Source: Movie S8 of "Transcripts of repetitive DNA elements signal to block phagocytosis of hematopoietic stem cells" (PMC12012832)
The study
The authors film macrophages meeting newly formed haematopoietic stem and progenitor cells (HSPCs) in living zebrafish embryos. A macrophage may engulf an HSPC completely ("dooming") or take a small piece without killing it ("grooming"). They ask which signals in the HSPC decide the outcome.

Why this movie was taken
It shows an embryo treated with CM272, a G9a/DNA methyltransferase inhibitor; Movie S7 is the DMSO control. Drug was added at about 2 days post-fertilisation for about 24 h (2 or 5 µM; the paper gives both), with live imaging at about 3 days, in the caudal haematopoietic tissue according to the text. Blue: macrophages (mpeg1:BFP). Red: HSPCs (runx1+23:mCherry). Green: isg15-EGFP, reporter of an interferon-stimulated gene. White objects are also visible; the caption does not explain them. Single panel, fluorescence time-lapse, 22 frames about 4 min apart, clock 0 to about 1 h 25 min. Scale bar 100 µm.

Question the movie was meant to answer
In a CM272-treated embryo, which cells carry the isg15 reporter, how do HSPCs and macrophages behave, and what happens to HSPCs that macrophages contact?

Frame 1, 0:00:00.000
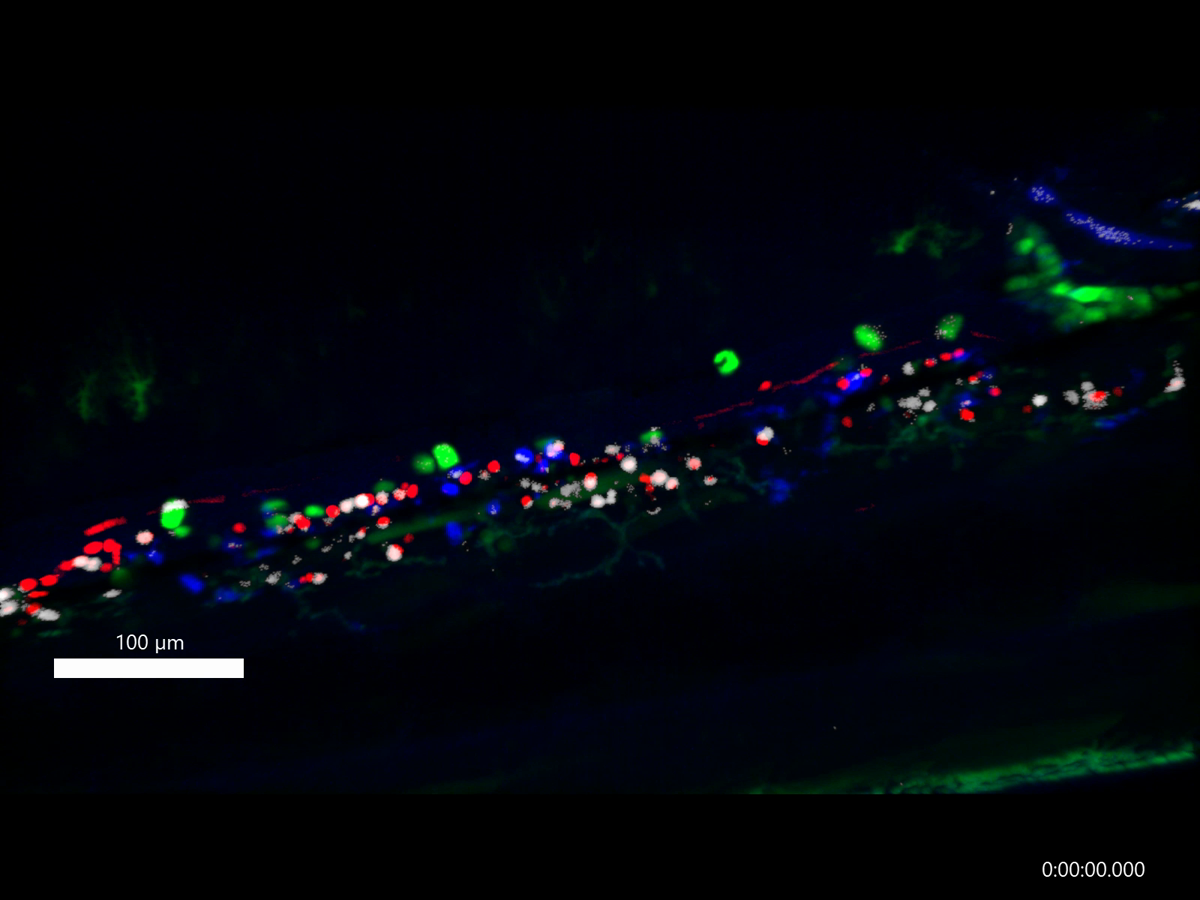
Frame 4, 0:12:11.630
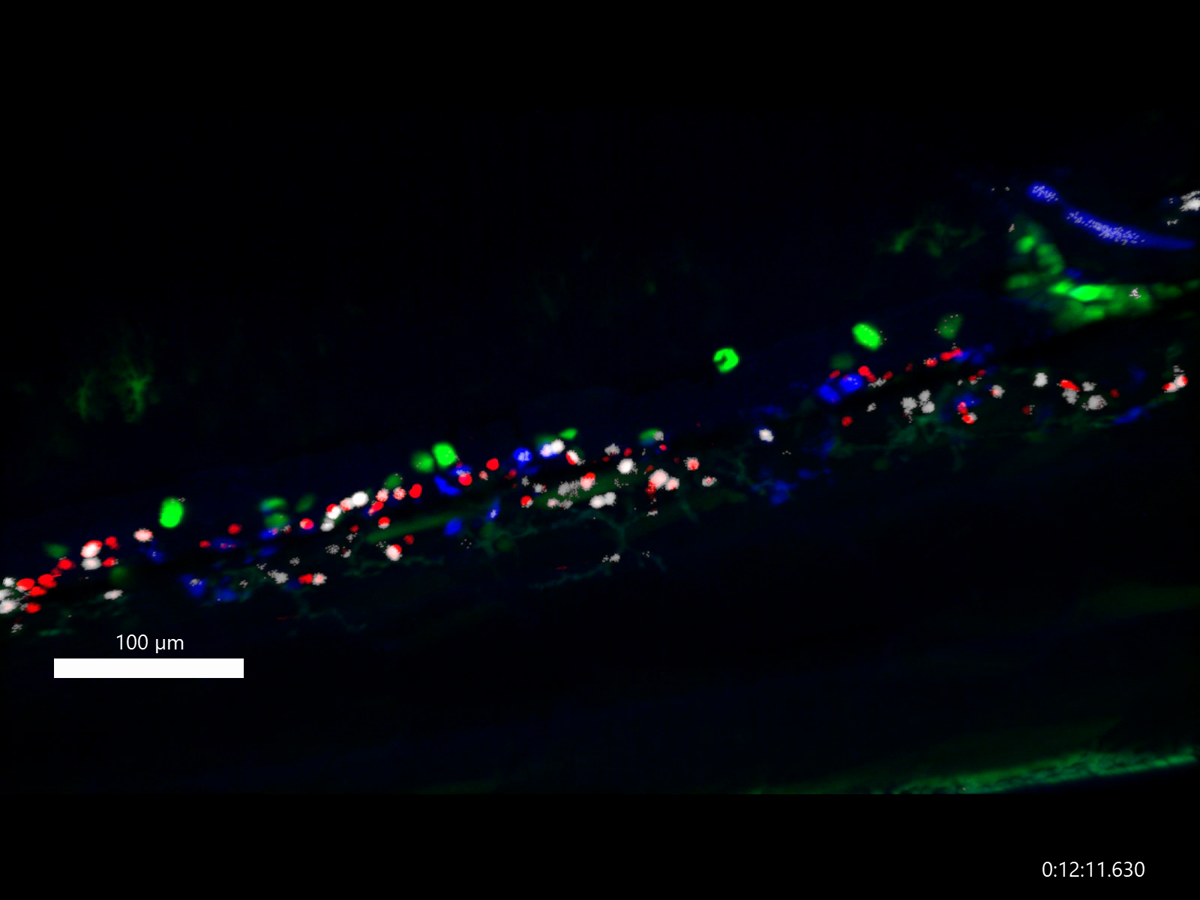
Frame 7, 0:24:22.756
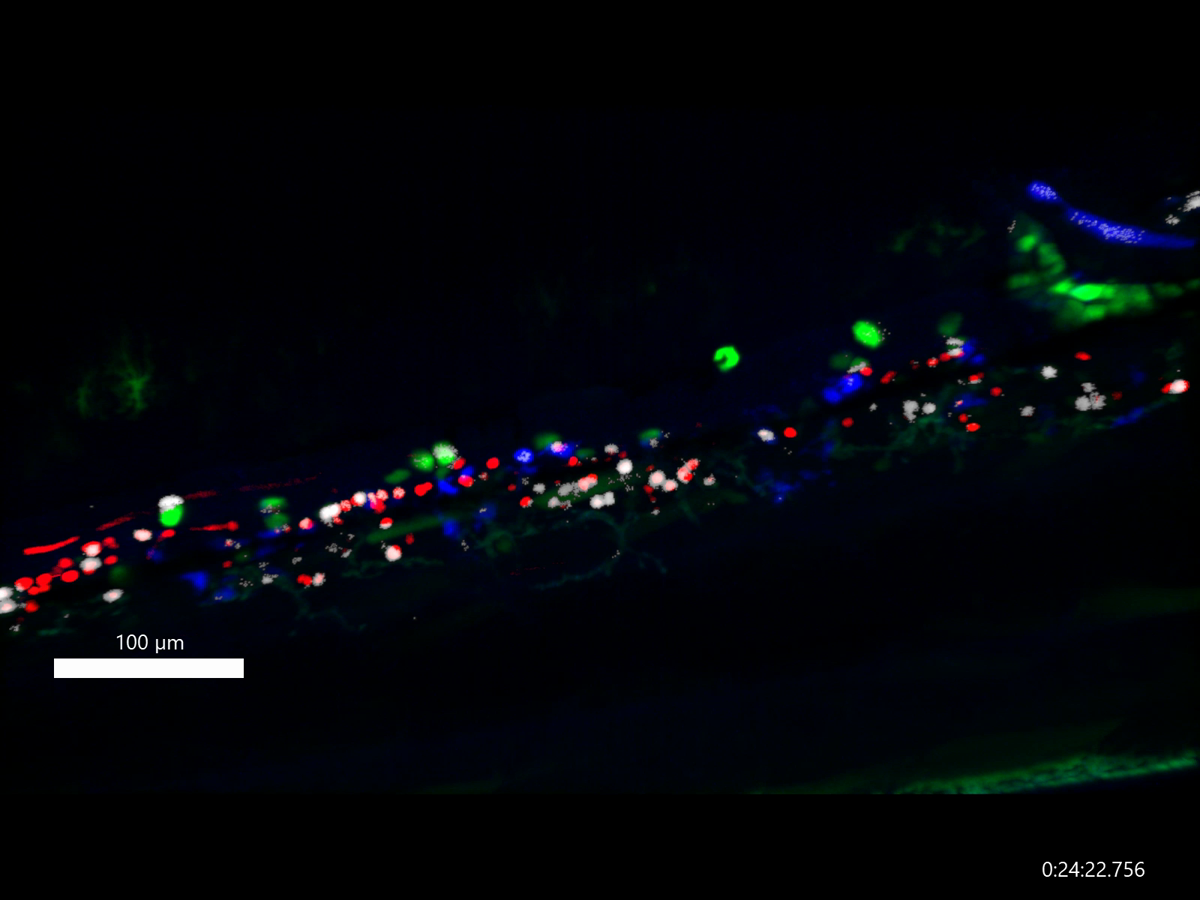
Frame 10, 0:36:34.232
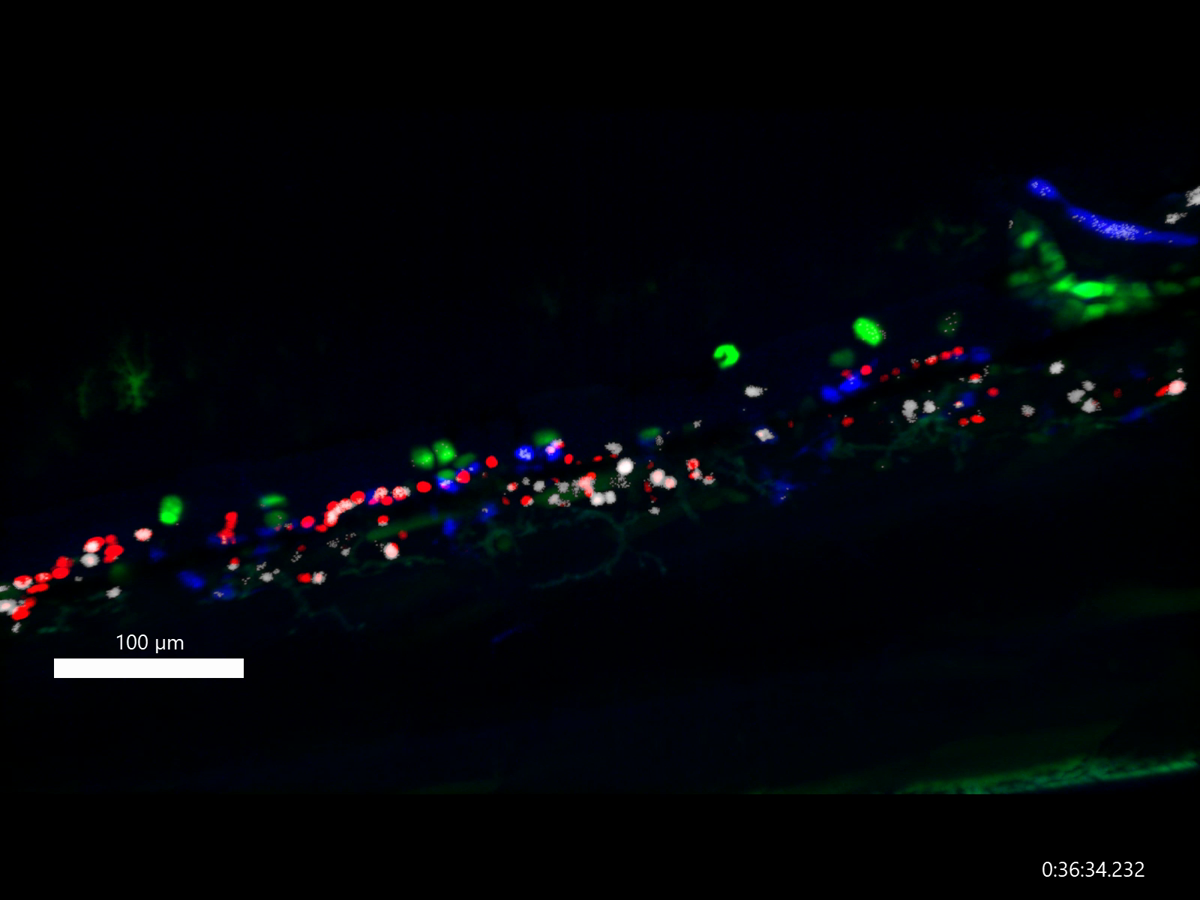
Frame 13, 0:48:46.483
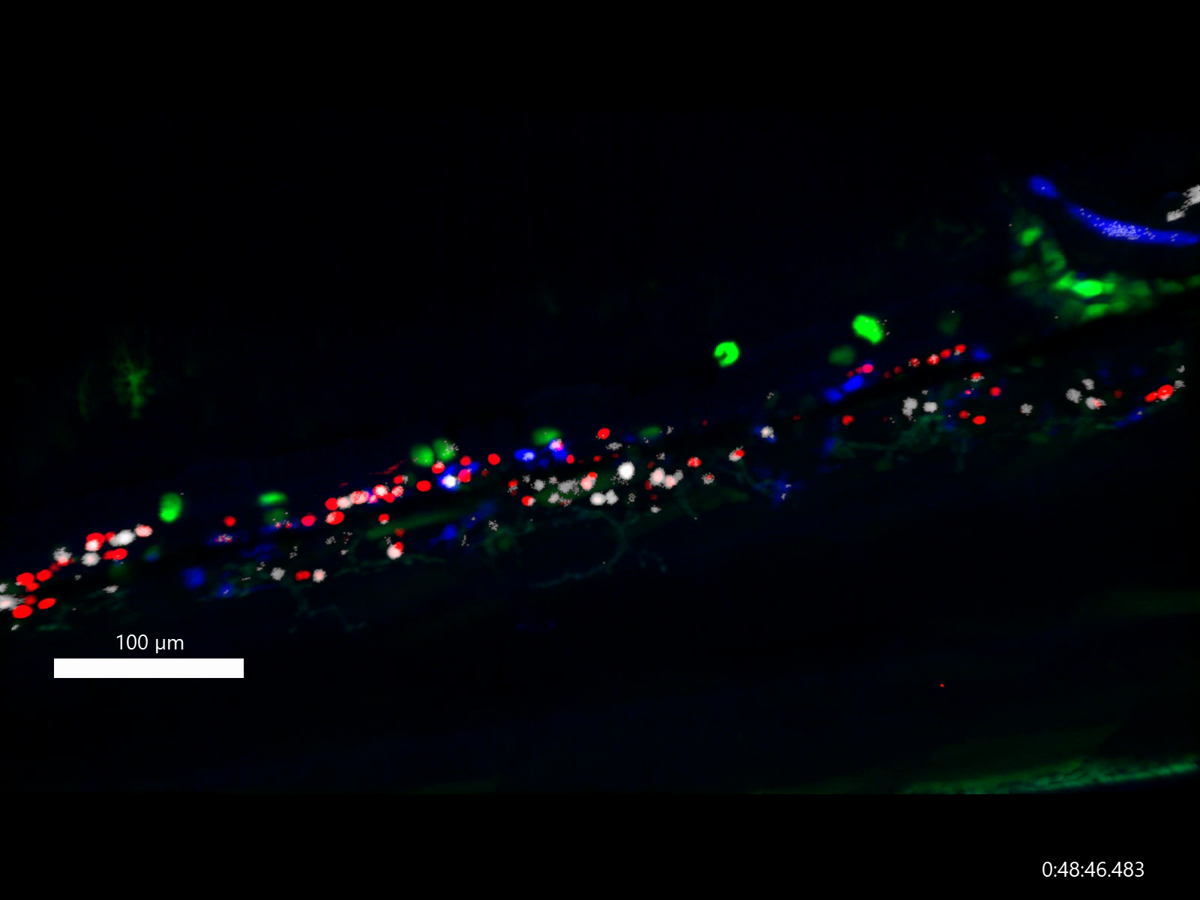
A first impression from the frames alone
Passing HSPC streaks test what the unexplained white signal means. Seen: white covers the ventral part of the large tail-tip-side isg15 cell at 0 and 24 min, when mCherry streaks line up with it, and leaves when they leave. The same happens at other isg15 cells around 28-32, 48 and 61-65 min. Inference: white is probably a thresholded mCherry-EGFP overlap. If so, lasting white on lodged HSPCs could mean real isg15 reporter in many HSPCs, and my notes call S7 nearly white-free. The same events also show that projection overlap alone can produce false white, so the fraction of isg15-positive HSPCs cannot be read from this rendering.

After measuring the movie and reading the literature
White marks red-green overlap, sometimes falsely
In this drug-treated zebrafish movie the unexplained white is most likely an added layer marking where red stem-cell and green interferon-reporter signals overlap; it lights up falsely when a fast-moving stem cell passes over a green cell, and the control movie lacks the layer, so white cannot be compared between them.

The biological question is how many blood stem cells switch on the interferon reporter isg15 after CM272. White objects dominate the picture, but the caption does not say what white means. Raw channels and mask settings, which would settle it, are not available.

HSPCs carried by flow appear as thin red streaks. In four clear cases in this one embryo, the part of a streak lying on a green isg15 cell is white and gone in the next frame: one cell at 0, 24 and, smaller, 32 min, and a pair at 32 min. At the pair, red equals blue along the crossing, and just off the cells the same streak is red with green 1-2. Across 13 transient streaks, white fills 0.36 of columns over green (0.07 in adjacent frames) and 0.02 off green.

The rule is not clean event by event. Six of 12 detected streak/green runs had no white and only two distinct patches were fully white, although straight extrapolation misses curved paths and faint streaks. In a ring test three of nine cells were positive, five not significant and one negative; one green cell had white speckle in all 22 frames. Of the reader's later events, 48 min is speckle and 65 min at the left cell is a touching white HSPC.

The colour evidence is stronger. Where red and green are both strong, blue matches red or green in 135,024 of 146,280 pixels in S8, against 294 of 4,739 in the DMSO movie, where contact is yellow. So S8 carries an added layer that S7 lacks, and white cannot be compared between them. Rendering may not be the whole difference: with a guessed green cut-off, 6.5% of S7 cell-frames would pass, but the display scales are unmatched.

Since a flowing and a fixed cell do not share cytoplasm, streak white is a false isg15 call. Why they overlap is untested. White on lodged objects is stable (541 of 569 stay white); that it mostly reflects real EGFP is inference, and green neighbours could give the same. The white share is 55% of objects or 36% with visible mCherry, depending on the rule.

The paper reports the biology: about a threefold rise in isg15+ HSPC number by imaging (Fig. 4G), but about 17.5% to 19.5% by flow (Fig. S4I). Whether Fig. 4G used such a layer is unknown. False overlap in projections is known (PMC6114514).

Verdict: white flashes exist and the cautious inference holds, but not every listed event or crossing fits. It is a display artefact and a warning, not new biology.

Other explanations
1. Independent fourth dye. For: speckle without visible red on one green cell in 22 of 22 frames. Against: white comes on along streaks over green and goes in the next frame; caption names no fourth label. About 6%. 
2. Streaking cells are themselves isg15+. Against: in the frame-9 pair case the streak is red with G 1-2 just off the cells. Below 3% for the four clear cases; open for compact patches (frames 7, 16, 17 at the pair). 
3. Ordinary red+green mixing. Against: S7 contact is yellow, median R-B 96-126 in three frames checked. About 1%. 
4. Bleed-through of mCherry explains lodged white. Against: non-white red px have median G 3, 95th percentile 19, though the whitest cells cannot be checked. About 10%. 
5. Lodged white is HSPCs over diffuse green niche cells or dim autofluorescence. For: many objects half white/half red, or grey without visible mCherry. Likely for some; fraction not measured.

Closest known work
Nearest for the method: PMC6114514 (passages opened). Same: colocalised voxels shown as white, and maximum projections said to raise colocalisation and risk false positives. Differs: Tau and tubulin, no flowing cells. 
Source PMC12012832 (opened in passages): claims more isg15+ HSPCs with CM272; does not describe the white layer. 
PMC9524573 (keyword search, no match): earlier macrophage-HSPC paper. 
PMC10704509 (passages opened): isg15:eGFP as interferon reporter, no HSPC overlap. 
PMC11209969: seen in search only, not opened. 
Left as new: only the application of a known hazard to this movie and the S7/S8 rendering mismatch.

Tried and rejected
Automated streak extrapolation gave a mixed result, reported above. White = sqrt(red x green): inconclusive. S7 with a display cut-off of median G >15 gives 6.5% of 3,306 cell-frames, >20 3.2%, >30 1.1%. This counts against saying that rendering alone explains the S7/S8 difference, but green display scales are not known to match. Drift about 10 px vertically, corrected in the ring test. One script gave no output and was rerun. Dorsal/ventral and tail-tip orientation not verified.

